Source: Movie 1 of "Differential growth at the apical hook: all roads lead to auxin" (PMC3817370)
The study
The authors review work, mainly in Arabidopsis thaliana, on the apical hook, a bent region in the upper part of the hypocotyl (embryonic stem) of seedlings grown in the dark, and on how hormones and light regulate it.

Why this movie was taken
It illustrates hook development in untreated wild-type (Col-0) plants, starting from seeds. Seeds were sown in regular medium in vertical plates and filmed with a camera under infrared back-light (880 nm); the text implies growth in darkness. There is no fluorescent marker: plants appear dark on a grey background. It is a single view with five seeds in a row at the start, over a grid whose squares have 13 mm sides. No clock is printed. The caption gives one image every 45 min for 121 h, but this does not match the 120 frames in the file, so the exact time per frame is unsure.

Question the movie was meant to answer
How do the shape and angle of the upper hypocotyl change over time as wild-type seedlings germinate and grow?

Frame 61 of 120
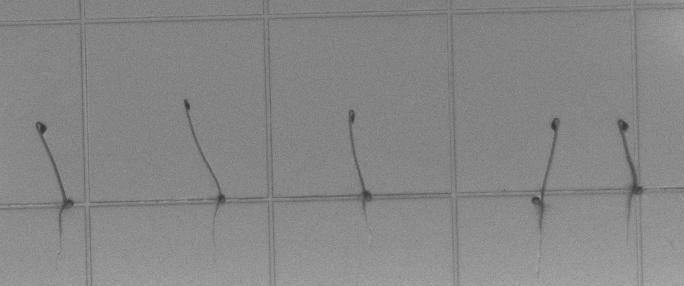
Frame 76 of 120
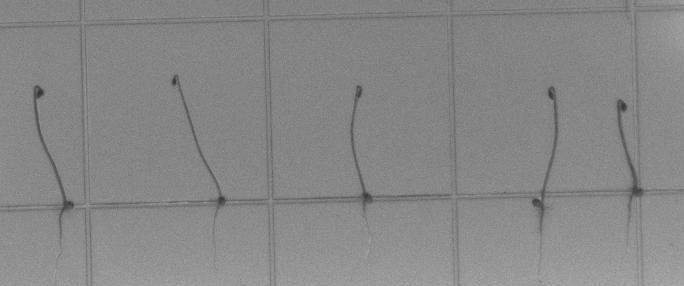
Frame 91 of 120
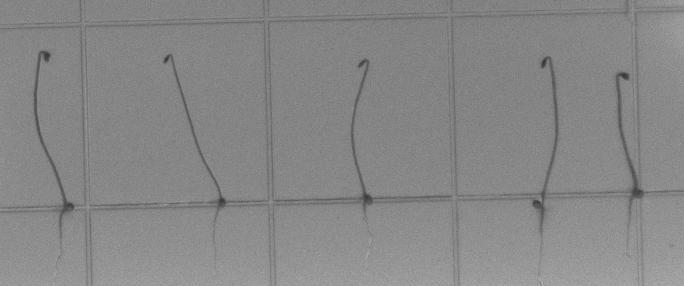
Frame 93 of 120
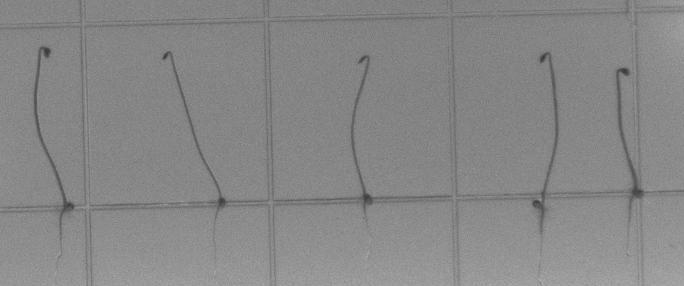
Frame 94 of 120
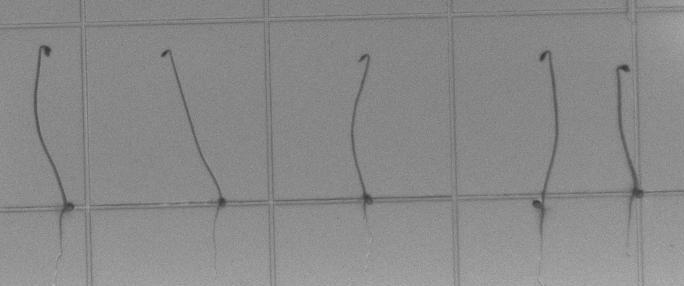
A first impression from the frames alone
A closed hook changes sides during maintenance without first opening. In the frames, the cotyledons pass through an edge-on view and reappear on the opposite side of the stem. The third seedling's top rises steadily through the change, with no jump and fall of about a cotyledon length as expected if the hook had straightened and re-bent. This favours rotation about the stem axis. Inference: either the upper stem twists, or the slow-growing side migrates around the circumference so that the auxin maximum moves to other cell files. The second option would mean the hook's side is not fixed at formation. The two seedlings that flip also have the thinnest stem silhouettes, but with five plants this may be chance. A single view cannot separate torsion from migration.

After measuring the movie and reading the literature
Bent seedling tips can swing to opposite side
In two of five dark-grown Arabidopsis seedlings seen from one side, the bent tip swung to the opposite side of the stem with no sign that it first straightened; what turned it, twisting or a shift in growth, could not be tested.

What cannot be told comes first. The cause of this movement needs a second view, surface marks, or a growth or auxin readout by side, and this single silhouette movie has none.

What is seen is clear. In 2 of 5 wild-type seedlings the hook changes sides, once each. Seedling 2 has its cotyledons right of the stem to about frame 54, edge-on over about 58-66, and left from 67-68 onward. Seedling 3 does the same at frames 80-87. The head's signed distance from the stem axis switches sign in these two and not in seedlings 1, 4 and 5. Only seedling 2 is clearly in maintenance; seedling 3's hook opens as its flip finishes.

Full straightening and re-bending should lift the tip about 12 px. Tip height stays within 1.6 px of a smooth trend, and an artificial 12 px bump would have been detected at 11.7-12.5 px. The test is blind below about 5 px, because non-flipping plants stray by up to 4.3 px. Partial opening, or opening along the line of sight, therefore remains possible. A seedling that truly opens, number 1, looks different.

Where the turn occurs could be tested in one plant. Seedling 3's bowed lower stem moved at most 0.4 px from 1.3 mm below the tip to the base; a half roll would move it 14-22 px. Its turn lies in the hook, the neck below and newly added tissue. Seedling 2's stem is too straight for this test, so rolling from the base remains possible there.

The first reader's two options, stem torsion or migration of the slow-growing side, are a fair pair, left undecided. I lean toward torsion or passive rolling (about 55%) because the two flippers have the faintest, probably thinnest, stems before and after the flips, although five plants make that a 1-in-10 coincidence. Migration has no direct evidence. A consequence one might expect, leaning of the stem toward the new hook side, followed 1 of 2 flips, which is no support.

The review uses the movie only to illustrate the phases; its whole text and four figures mention no side change. The nearest paper opened, PMC5140061, already describes both mechanisms in general, including cotyledons rotated by hypocotyl torsion. What remains is a modest description: a bent hook changing sides in 2 of 5 plants. For these seedlings at least, a side-view hook angle would have been misleading while the hook was edge-on.

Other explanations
1. Migration of the slow-growing side around the stem, about 25-30%. For: growth perpendicular to a bend turns its plane without torsion. Against: no growth or auxin readout; each flip happens once with no return. Prediction: inner and outer cotyledons exchange places, which torsion would not do; not resolvable here.
2. Opening and re-bending the other way, about 5-7%. Against: no 12 px height bump, no upright stage like seedling 1. Not excluded: partial opening below about 5 px, or opening along the line of sight.
3. Whole seedling rolling from its base: excluded beyond about 30 degrees in seedling 3; about 10% for seedling 2, where the test has no power.
4. Image artefact: under 2%.
Torsion and migration may also act together.

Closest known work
Nearest: PMC5140061 (opened, passages), 3D kinematics of plant nutation. Same: it sets out both candidate mechanisms, growth perpendicular to the bend turning the bending plane, and torsion, where 'the cotyledon on top of a hypocotyl will rotate'. Left as new: the description of a bent Arabidopsis hook changing side in 2 of 5 wild-type seedlings.
PMC12451244 (opened, passages): hooked Averrhoa leaf tip moving out of plane in nutation; leaf, oscillating, no lasting side exchange reported in the passages.
PMC6892981 (opened, passages): SPR1 overexpression gives helical etiolated hypocotyls; transgenic, hook side not followed.
PMC3935338 (opened, passages): hook review whose references include Britz and Galston 1982 on the hook and nutation in pea; that work was not opened and could contain a similar observation.
PMC3986542 (opened, passages): pea hook and gravity; mentions circumnutation in persimmon hook formation.
PMC12318229, PMC4396199, PMC11840410, PMC4593951, PMC6678082 (opened, passages): hook kinematics or auxin asymmetry; no side reversal in the passages found.

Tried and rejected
First drift correction failed; a patch-matching one left jitter of several px and was replaced by a seed-line fit. Offsets before about frame 48 are contaminated by the seed coat and ignored.
Against or weak: tip height has no power below about 5 px, since non-flippers deviate up to 4.3 px. Seedling 2's rise slows across its flip (3.2, 1.9, 1.5 px per frame before, during, after) and its residuals drift from +1.5 to -1.4 px. Seedling 2's top stem (1.3-1.9 mm below tip) moved 1.3-2.0 px, and its base roll is untestable. Seedling 3's head length at frame 84 (24 px) is a threshold outlier, and its shortening after 86 reflects opening.
Tested whether hook side steers later stem bending: 6 of 7 stretches of stable side changed tilt toward the hook by 12-34 degrees, but after flips it is 1 of 2, and return to vertical confounds it; dropped. Handedness cannot be read from one view. Ten searches of openly licensed titles and abstracts found no report of a hook changing side; older non-open literature is not covered.

